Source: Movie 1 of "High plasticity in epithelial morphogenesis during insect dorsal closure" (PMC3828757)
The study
The authors examine how insect embryos close their backs, when the epidermal flanks replace the extraembryonic tissue over the yolk. Tribolium has two such tissues: the serosa, an outer cover around embryo, amnion and yolk, and the amnion, connected to the embryo's flanks. They film and stain wild-type embryos and embryos in which RNAi against Tc-zen1 removes serosal identity.

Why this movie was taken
It is the wild-type overview, without cell tracks. One living, untreated embryo carries a ubiquitous nuclear-GFP transgene, so nuclei of all tissues appear bright on dark. Dorsal–lateral view, anterior left, dorsal up. Each frame is a maximum-intensity projection (65 µm stack, 5 µm steps), recorded about every 5 min at 25 °C. The printed clock runs from −56 to 800 min, with zero set by the authors at a reference event. The vitelline membrane is autofluorescent; some photobleaching late on makes dorsal yolk granules more visible. Scale bar 100 µm.

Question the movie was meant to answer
How do the extraembryonic tissues and the embryo's flanks move and change shape over this period, and where?

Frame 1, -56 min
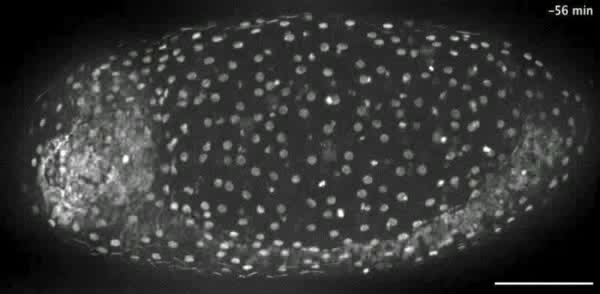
The beetle embryo still has an open back: its body lies along the ventral side of the yolk, and the serosa wraps the whole egg contents. The serosa is a thin epithelium of large, flat cells; in Tribolium these are known to be polyploid, which fits the large, round, widely and fairly evenly spaced nuclei over the dark yolk. Similar nuclei overlie the head and line the egg's outline, so the cover looks continuous on this side, with no gap or crowding that would signal contraction.

Beneath it, the embryo's small diploid cells are packed so tightly that their nuclear GFP merges into a haze, dense in the head at the anterior pole and continuing as a ventral band that curves up around the posterior pole. This layout suggests that germband retraction is finished or nearly so. The amnion, joined to the flanks, cannot be separated from the other layers in this projection.

To close the back, the extraembryonic tissues must clear the embryo and withdraw over the yolk while the flanks advance to the dorsal midline. In other insects, the serosa ruptures and contracts, probably by actomyosin. The movie tests where each tissue moves and deforms, though nuclei alone will not reveal force.

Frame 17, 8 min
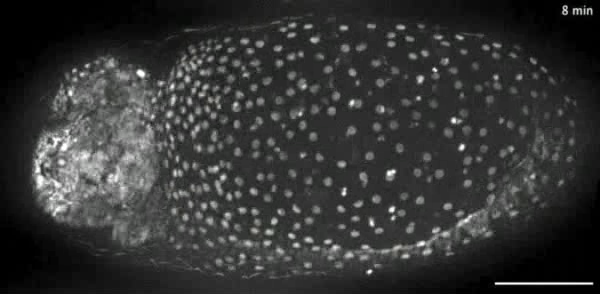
The serosa has opened and is peeling back off the head. Clock zero is therefore probably its rupture, although the tear itself is not seen; in *Tribolium* it is known to start anteroventrally.

Tension apparently built first. Serosal nuclei gradually crowded over the anterior dorsal side, and by -4 min the head had been drawn slightly inward from the anterior pole. Between -4 and 8 min, the large serosal nuclei cleared most of the head, which sprang forward and bulged. Such rapid recoil suggests that the intact cover had been compressing the embryo.

Serosal nuclei now pack tightly in a collar behind the head, where the egg contents narrow dorsally, while those farther back remain widely spaced. The serosa is thus condensing from its free anterior edge, with cells narrowing rather than multiplying. Actomyosin contraction is the likely driver, but nuclei cannot show it. The flanks have not yet risen appreciably over the yolk, so withdrawal of the cover precedes their closure.

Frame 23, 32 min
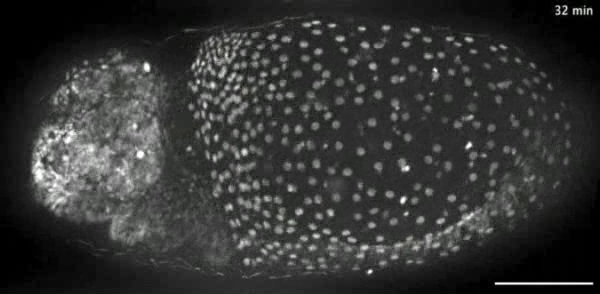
The serosa keeps withdrawing posteriorly, and its free edge tilts because it retreats faster ventrally than dorsally. By the scale bar, the edge moves roughly 55-65 µm along the ventral flank but only about 20-30 µm on the dorsal side, while the head now barely moves. The faster ventral retreat fits an anteroventral opening, with the sheet gathering toward the dorsal side.

The whole front half of the sheet travels, not just its margin: round, well-spaced nuclei over the mid yolk shift back by about 20 µm, most of it in a burst after 20 min, whereas those near the posterior pole move only about 6 µm. Because the dorsal edge moves little farther than the mid yolk cells, crowding behind it grows slowly, but along the ventral side serosal nuclei pack tightly and many look narrow. Sustained contraction, probably by actomyosin, would explain this better than passive recoil alone.

Behind the head, retreat uncovers the anterior trunk flank as a haze of small nuclei. The dim dorsal strip is probably covered by amnion, though this cannot be confirmed here. The more posterior flanks have not visibly climbed, so exposure still outpaces closure.

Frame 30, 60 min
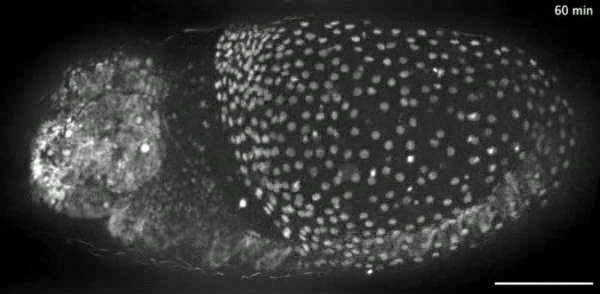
The serosa keeps condensing toward the dorsal side at much the same pace. Over 28 min its free edge retreats about 50 µm on the ventral side and about 25 µm dorsally: the dorsal rate is unchanged and the ventral rate falls only slightly. The edge tilts further and serosal cells pile up dorsally behind the head. Many nuclei near the edge are narrow from front to back, as expected if cells shorten along the direction of retreat. Farther back, serosal nuclei remain rounder and more widely spaced, so the contraction is still graded, although the mid-yolk cells are carried back another 13 µm or so.

The yolk just behind the head is not left bare: small, dim, scattered nuclei lie between head and serosa, grading into the dense flank. These are probably amnion, strengthening the earlier suggestion that amnion covers the exposed yolk and bridges flank and serosa; in *Tribolium* it is known to turn inside out with the retreating edge (PMC4786423). Ventrally, retreat uncovers lobed trunk tissue, probably appendages or segments, but the posterior flank has hardly advanced.

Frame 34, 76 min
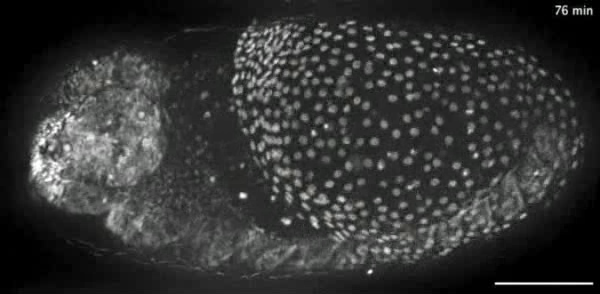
The serosa keeps condensing, and its ventral side speeds up. In 16 min its free edge retreats roughly 40-45 µm ventrally and 15-20 µm dorsally. Rounder nuclei well behind the edge continue to shift back, by about 10 µm, so the dorsal edge gains on them and the cells between continue to crowd, with narrow, slanted nuclei in the densest patch. The sheet behind the edge has moved in bursts roughly 20 min apart since the head was freed, rather than smoothly. This fits episodic contraction that pulls the retreating edge dorsally and posteriorly, though movements of the egg contents or passive dragging of the rear cells could also produce steps.

The embryo's flanks respond little. More segmented trunk is uncovered ventrally, and amnion-like nuclei remain sparse over the widening gap behind the head. The abdomen shows more clearly around the posterior pole, but it shifted back and forth with the egg contents, so sustained flank advance is not yet evident.

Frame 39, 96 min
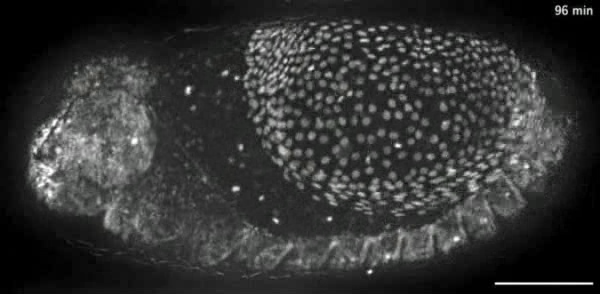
The serosa now squeezes and starts to slip off the posterior end, having uncovered most of the visible flank. Its ventral edge accelerates, sweeping back more than 100 µm along the abdomen by 92 min, while the dorsal anterior edge retreats only about 12 µm.

From 84 min, serosal nuclei crowd over the posterior pole, and neighbouring serosal cells reverse their earlier backward drift, moving roughly 15 µm anteriorly. Then, between 92 and 96 min, the sheet pulls inward from the pole and lies as a tight, crowded band across the last abdominal segments, with the tip of the abdomen protruding beyond it. This resembles the head's release: tension probably builds while the cover is held over a curved end. In *Tribolium* the serosal edge is known to squeeze the abdomen before clearing it, with apical F-actin enriched in the serosal cells (PMC4786423). Active contraction of the rear cells therefore seems likelier than mere dragging.

The edge now closes in from front, ventral side and rear, with crowded, elongated nuclei around rounder central ones. The gap between serosa and flank is nearly free of nuclei, probably spanned by stretched amnion. The trunk's flank margin has barely risen, so this is uncovering, not yet closure.

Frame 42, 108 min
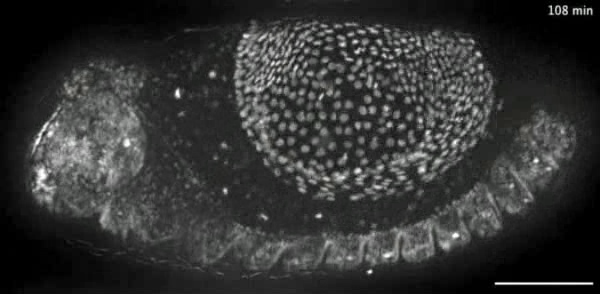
The serosa clears the posterior end and recoils off it, becoming a compact dorsal cap. Its posterior edge moves forward by about 30 µm and separates from the abdomen by 100 min, then moves 15 µm by 104 min and only a few µm more by 108 min. This decelerating motion suggests stored tension being released, probably with continuing contraction, and matches the snap over the abdomen described in *Tribolium* (PMC4786423).

Rear serosal nuclei become densely packed and elongated, while central ones stay rounder, so both ends of the sheet now condense. The anterior edge advances roughly 10 µm, but amnion-like nuclei ahead of it and the back of the head shift forward similarly. The edge is therefore probably carried by moving yolk rather than respreading.

As the cover lets go, the abdominal tip extends slightly backward. A nearly nucleus-free gap, presumably stretched amnion, opens beside it. The flank margin still shows no clear dorsal advance.

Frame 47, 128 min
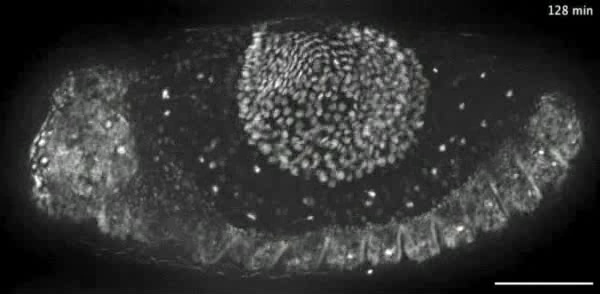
The serosa contracts hard from its rear, shrinking its cap to a compact disc. After a pause this happens mostly in one burst: the posterior edge creeps about 6 µm forward by 112 min, jumps 35-40 µm by 116 min and another 25 µm by 120 min, then nearly stops. The anterior edge barely moves, so this is shortening, not carriage by the yolk.

At 116 min a sharp line separates a dense rear band from the wider-spaced central cells, and the line then travels forward over the round central nuclei. The rear arm of the sheet is probably folding medially over the centre. Sections of other *Tribolium* embryos show just such anterior and posterior arms, with serosa and amnion folding together as a bilayer (PMC4786423). A sudden fold can explain the jump, though release of an attachment could contribute. By 128 min the line has blurred and central nuclei crowd too, so condensation now reaches the whole sheet.

Bright, scattered nuclei appear over the vacated yolk just as the edge recoils. They are probably amnion: the study's companion tracked film follows such nuclei to show how the amnion behaves. The abdominal tip lifts about 10 µm, while most of the flank barely climbs.

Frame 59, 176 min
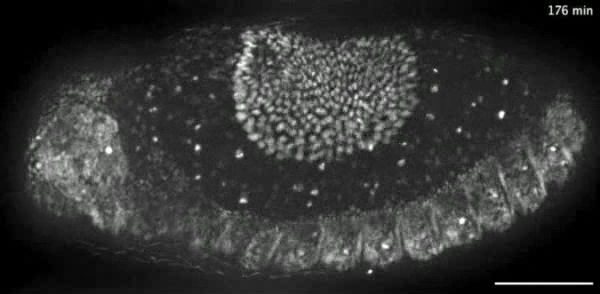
The serosa is changing from a contracting sheet into a thick, indented dorsal mass. The disc stays about 190 µm long, while its ventral edge moves roughly 20 µm dorsally; its rear edge spreads slightly until 144 min, then moves about 15 µm forward. The egg contents pulse about every 15 min, each time shifting trunk and head some 5 µm in opposite dorsoventral directions and then back, while the eggshell stays still.

The main reshaping is anterior-dorsal. By 136 min a dim oblique crease separates slanted, squeezed nuclei from those behind. The crease then shifts roughly 20 µm forward, and by 160-176 min the shrinking front patch has become a dim hollow rimmed by bright, stacked nuclei. These cells are probably sinking inward as the rear fold advances over them. In *Tribolium* the folded, compacted serosa is known to form a dorsal organ with a hollow centre (PMC4117572, PMC4786423); this is probably its start. Central nuclei look smaller and denser, as expected if cells lengthen inward.

The mid-trunk and abdominal flank margins now rise roughly 10 µm, and internal spots shift 5-9 µm, so rotation of the embryo explains much of it, though the flank also looks taller: possibly the first real closure. Behind the serosa, an amnion nucleus near the abdomen moves about 18 µm toward the posterior pole as the serosa draws away.

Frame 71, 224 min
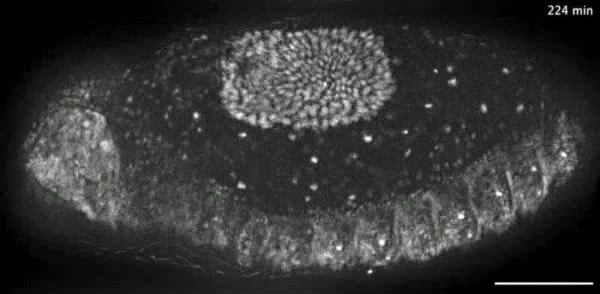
The serosa keeps contracting into a compact, thick dorsal mass, now mainly from its ventral side. With the pulsing of the egg contents averaged out, its ventral edge rises about 20 µm, faster in the second half, while scattered bright nuclei just beyond it rise only 5-10 µm. The serosa is therefore pulling away from these amnion nuclei. Its front edge shifts about 10 µm forward, as do the head and nearby spots.

The amnion behaves quite differently from the serosa: nuclei behind the mass travel about 18 µm toward the posterior pole, while nearby abdominal spots move only about 7 µm that way. The amnion is probably spreading over yolk that the serosa no longer covers.

Inner serosal nuclei become elongated and point toward a common centre, while rim nuclei stay bulkier and overlap. This fits tall, tilted cells being drawn inward beneath a curling rim, an early dorsal organ. The anterior hollow persists to 216 min, then blurs. The dorsal notch comes and goes with the pulses, so that part of the indentation is not lasting.

Mid-trunk margins rise about 10 µm and internal spots 6-7 µm, so this slow flank advance is mostly rotation of the embryo.

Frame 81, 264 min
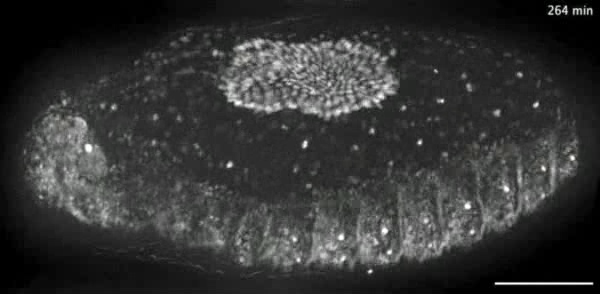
The serosal mass narrows across its dorsoventral axis while the flanks rise. Averaged over the pulses, its ventral edge rises about 18 µm and its far dorsal edge moves about 6 µm the other way, with small nuclei now visible beyond it, while its length holds near 180 µm. Opposite movement of the two edges shows true contraction rather than rotation alone. Width falls from about 105 to 82 µm. Slender inner nuclei still converge beneath a bulky rim, supporting an inward-drawn early dorsal organ. The anterior hollow reappears at 232-236 min, so its blurring at 224 min was not permanent covering.

The mid-trunk margin climbs roughly 10-15 µm, against 6-8 µm for nearby internal spots, and the segmental furrows lengthen. Stretching of the dorsal flank may therefore add to embryo rotation, though when a curved body rolls, the margin facing the viewer also appears to move farther than ventral spots near the outline. The abdominal tip hardly rises, so this advance is regional.

Amnion nuclei behind the serosa keep travelling toward the posterior pole, about 15 µm, twice as far as nearby abdominal spots. The embryo also lengthens along the egg, its head spots moving forward and its abdominal spots back.

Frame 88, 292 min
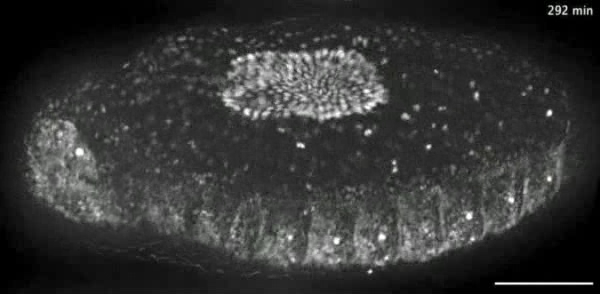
The serosal mass keeps compacting, now mainly from its far dorsal side. Its far dorsal edge moves about 8-10 µm toward the ventral side while the ventral edge stays nearly put, so the mass narrows. Its rear edge swings with the pulses of the egg contents, being forward at 272 min and partly back at 288 min; averaged over these swings, length falls by only about 5 µm. More small, sparse nuclei appear beyond the dorsal edge, probably amnion coming into view on the far side.

Slender inner nuclei still converge inside a bulky rim, and the anterior-ventral hollow persists, as expected if cells continue to tilt and sink.

The amnion nuclei behind the serosa move another 8-13 µm toward the posterior pole, so the tissue there continues to spread while the serosa contracts.

Mid-trunk spots hold their level and abdominal spots drop 2-4 µm on average, although a pulse makes the drop look larger at 292 min. The flank margin roughly holds too, so net closure is small here. Head spots still move forward and abdominal spots back, so the embryo continues to lengthen along the egg.

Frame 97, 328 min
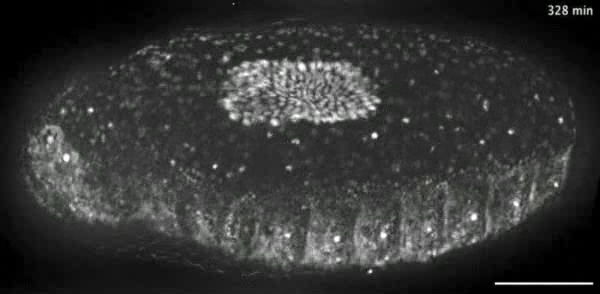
The serosal mass keeps shrinking slowly while rolling toward the filmed side. Its far dorsal edge moves about 10 µm ventrally, over half of it by 304 min, while the ventral edge follows by only about 5 µm. Its rear edge advances roughly 8 µm. Slender inner nuclei still point inward within a bulky rim. The anterior-ventral hollow stays clear to 320 min and then partly blurs; since it has blurred and reopened before, this need not be permanent covering.

Beyond the dorsal edge, a broader field of small, fairly regular nuclei appears, as expected if amnion surrounds the serosa and covers the yolk. Bright amnion nuclei behind the mass shift another 9-11 µm toward the posterior pole and slightly ventrally, while the serosa's rear edge goes the other way.

The embryo keeps lengthening: averaged over the pulses, spots in the head shift forward about 14 µm, abdominal spots move back 4-6 µm, and the mid-trunk stays put. Stretching is one explanation, but head rotation, with its dorsal lobe narrowing, could contribute. Abdominal spots also sink 3-7 µm. The flank margin shows no clear rise, so closure remains intermittent.

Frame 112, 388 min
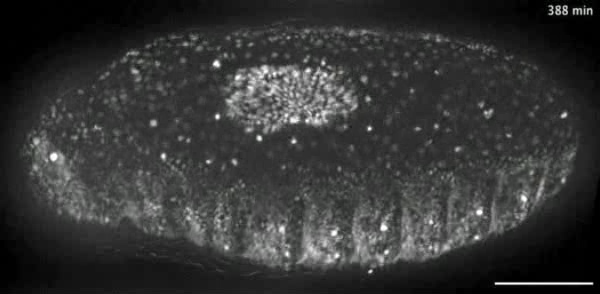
The serosal mass shortens again from its rear, speeding up as it goes. The rear edge moves about 5 µm forward by 360 min, then roughly 17 µm by 388 min, while the front edge shifts only about 5 µm back. With little change in width, this is true compaction. The rear-dorsal corner disappears first, leaving a blunt point that then rounds off. Inner nuclei now converge more clearly on one centre, and the bulky rim becomes finer and less distinct. Rim cells are probably being drawn inward as the dorsal organ deepens, although a projection cannot show depth and some cells may be lost.

The mid-trunk flank margin rises about 10-15 µm, against 8-10 µm for internal spots there, so rotation of the embryo explains most of the advance. The serosa drifts 3-6 µm the opposite way, however, which rotation of the whole egg contents cannot explain: flank and serosa are converging and the band of amnion between them is narrowing. Head spots advance about 12 µm and abdominal spots move back 3-7 µm, continuing the embryo's lengthening.

The rhythmic pulsing of the egg contents fades during this interval. The amnion nuclei behind the serosa also stop moving toward the pole, so their spreading phase is ending.

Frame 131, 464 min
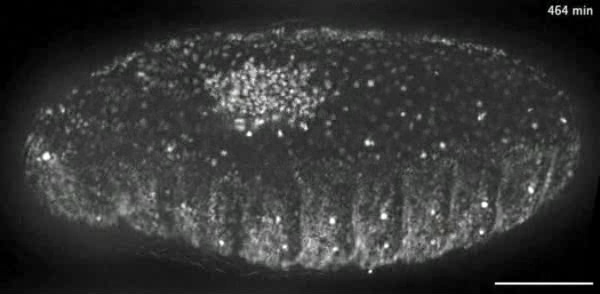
The serosal mass keeps shortening from its rear, then is abruptly pulled forward. The rear edge advances about 30 µm, mostly before 452 min, while the front holds nearly still to 448 min. Between 448 and 452 min the serosa jerks about 3-7 µm toward the head, and nuclei of the yolk surface between head and serosa jump about 3-8 µm the opposite way. The trunk does not move and the posterior yolk surface hardly does, so this is a local convergence rather than a shift of the whole egg. The front then draws out into a dorsal tongue 15-20 µm long by 464 min. A sudden contraction or fold of the amnion in front of the serosa would explain both movements; in *Tribolium* the amnion is known to form its own dorsal organ, which moves to behind the head (PMC4786423). A tear or brief muscle movement could look similar.

From about 424 min, the slender nuclei pointing to one centre give way to rounder, more separate dots, and the outline frays. Tall cells are probably tipping or sinking deeper, although early disintegration could look similar. Dim, regularly spaced nuclei occupy the yolk left behind, as expected if amnion covers it.

The flank margin rises roughly 10 µm, much like its internal spots (8-12 µm), so rotation of the embryo explains most of this advance, although some furrows reach farther dorsally.

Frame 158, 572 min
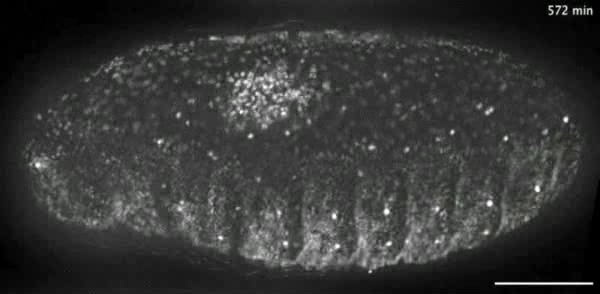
The serosal mass resumes shrinking, probably as its cells sink into the yolk as a dorsal organ. Its visible length falls from about 125 to 90 µm while its dorsoventral width changes much less. The front goes first, withdrawing about 15–20 µm by 500 min and only about 5 µm more afterwards, so the forward extension seen at 464 min was transient rather than lasting unfolding. The rear holds until about 552 min, then thins and pulls in.

The bulky ventral-rim nuclei disappear by about 520 min, while nuclei just ventral to the mass stay put, so rim cells have probably been drawn inward. Most remaining nuclei are discrete, which argues against wholesale disintegration, although bleaching or some cell loss could contribute.

The mid-trunk margin rises roughly 10 µm, against 4–5 µm for internal spots, so flank stretching again probably adds to rotation. Head and abdominal spots separate by another 12–15 µm, consistent with continued embryo lengthening.

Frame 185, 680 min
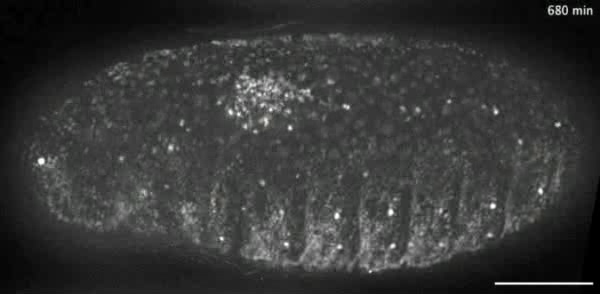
The serosa keeps shrinking, now mainly across its dorsoventral axis, probably as cells sink further into the yolk as a dorsal organ. Its length, including a rear tail, holds near 85-90 µm, but its dorsal edge moves roughly 8 µm ventrally, gradually and largely by 644 min. Just below, isolated bright nuclei rise about 5 µm, so surroundings close in from both sides. The ventral part thins into separate nuclei and the tail narrows to a string, while the core stays crowded. Inward drawing would leave such a frayed rim, but dispersal or death of peripheral cells could too.

The flank's advance is hard to judge: its edge fades into the yolk, and internal abdominal spots drop up to 3-4 µm rather than rise. Head and abdominal spots both shift about 3-5 µm posteriorly, so the embryo's earlier lengthening has paused.

With bleaching, round, dim bodies emerge over the yolk; some are yolk granules, so dim bodies alone no longer mark amnion. The discrete bright nuclei behind the serosa are better evidence that it persists, since the study's companion film follows amnion nuclei there through this period.

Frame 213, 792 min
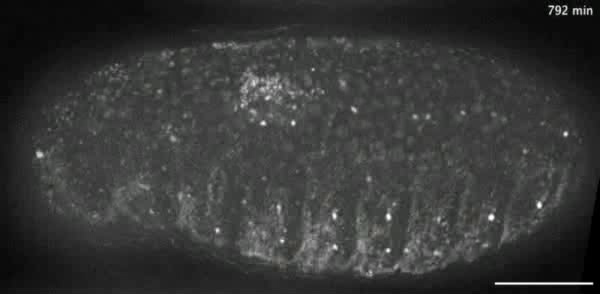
The serosal remnant shrinks further, mostly from its anterior-ventral side, while the embryo and yolk tilt together. Peripheral serosal nuclei thin out, mainly after about 736 min, and the mass's dorsoventral width falls from roughly 55 to 42 µm. Two bright nuclei just ventral to it rise only 5-8 µm, so the edge retreats more than its surroundings move. A crowded core persists, consistent with continued sinking into the yolk; death of rim cells or bleaching could contribute.

Head and anterior thoracic spots rise about 5-8 µm, mid-trunk spots barely shift, and posterior abdominal spots drop 11-15 µm, while dorsal spots move back and ventral ones slightly forward. This is a turn of about 3° in the image plane, gradual and fastest around 700-756 min. A bright speck on the ventral eggshell stays within about 1 µm of its place, so the embryo probably turns inside its shell, perhaps by its own movements; the whole egg has not turned. The drop noted at 680 min may have been its start.

Flank advance cannot be separated from this tilt. Dim granules still show over the dorsal yolk, and no meeting of the flanks is visible.

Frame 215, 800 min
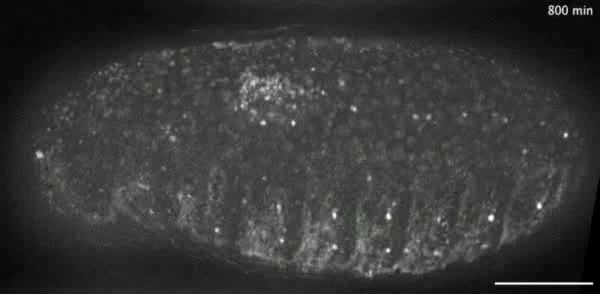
The system barely changes over these last 8 min. The serosal remnant keeps its crowded core, short rear tail and the two bright nuclei just ventral to it, all within about 1 µm of their earlier places, so the remaining cells are neither scattering nor vanishing quickly. This fits slow sinking into the yolk as a dorsal organ, but the interval is too short to separate sinking from gradual cell loss. The embryo's tilt has nearly stopped as well: head, mid-trunk and abdominal spots hold position, with only a shift of 1 µm or so near the posterior pole.

The flanks show no measurable rise, and their furrows still fade out over the granular yolk. The movie therefore ends with the serosa condensed to a small dorsal remnant but with closure not visibly complete on this side. The tissue covering the remaining yolk is probably amnion, which these faint, bleached nuclei cannot confirm.

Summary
The serosa, a thin cover of large, flat cells, opens, withdraws and condenses dorsally, exposing the embryo before its flanks rise. It is continuous at -56 min, with nuclei crowding anteriorly before zero. Between -4 and 8 min it clears the head, which springs forward, suggesting tension. Its free edge retreats fastest ventrally, squeezes the abdomen and slips off it by about 100 min. At 112-120 min the rear arm jumps forward, probably folding over the centre, and leaves a compact disc. Nuclei become narrow and dense, so cells change shape as the sheet contracts; actomyosin is the likely driver but is not shown here.

From 136 to 388 min an indented mass forms, its slender inner nuclei pointing to a common centre. This fits the dorsal organ known from *Tribolium*. By 800 min a small anterior-dorsal remnant persists, probably through sinking, though bleaching and cell loss could contribute. As the serosa shrinks, amnion nuclei behind it travel about 75 µm toward the posterior pole (128-328 min). Flank margins climb intermittently from about 128 min, largely through rotation and possibly with stretching, while the embryo lengthens along the egg. The flanks do not visibly meet.

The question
The movie answers partly. For the serosa it is clear: a whole-egg cover (-56 min) retreats from head and ventral flank, its edges closing in from front, ventral side and rear (96 min). It becomes a dorsal disc of radially arranged cells (224 min), then a shrinking anterior-dorsal mass (464, 800 min).

The amnion is answered in part: bright nuclei over the vacated yolk, followed as amnion in the study's companion tracked film, move away from the serosa toward the posterior pole until about 328 min instead of contracting with it. Without a tissue marker, dimmer nuclei cannot be separated from yolk bodies.

The flanks advance later and mainly in mid-trunk and abdomen, as their margins and furrows reach dorsally between 96, 224 and 464 min. Between 328 and 388 min the flank and serosa move toward each other, so part of this is real closure. How much is stretching rather than rotation is uncertain, and later advance is hidden by fading and tilt. Invagination depth and final closure remain unseen.

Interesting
1. The egg contents move rhythmically. Trunk and head swing about 5 µm and back roughly every 15 min from about 130 to 350 min, then the swings fade, while the eggshell stays still. Earlier, the serosal sheet retreats in bursts about 20 min apart. The swings are clear, their source is not: serosal contraction, yolk or embryo muscle could drive them, and frames 4 min apart could disguise a faster rhythm. Faster imaging with myosin and membrane markers would tell.

2. At 448-452 min the serosa jerks forward and the yolk surface behind the head jerks backward, while the trunk stays still; the serosa's front then briefly extends. The local convergence is clear, its cause a guess: sudden contraction or folding of amnion as it forms its own dorsal organ. An amnion marker and more embryos would show whether it recurs. The serosa's rear jumps at 96-100 and 112-120 min are likewise abrupt; cutting the rear edge beforehand would test stored tension.

3. Bright spots repeat in the trunk segments, roughly in two rows, from about 100 to 800 min. Their persistence argues against transient dying cells. They may be specialised cells with large nuclei, such as oenocytes, or simply autofluorescent. The repeat is fairly clear, the identity a guess. Cell-type markers, a DNA stain and a non-transgenic control would decide.

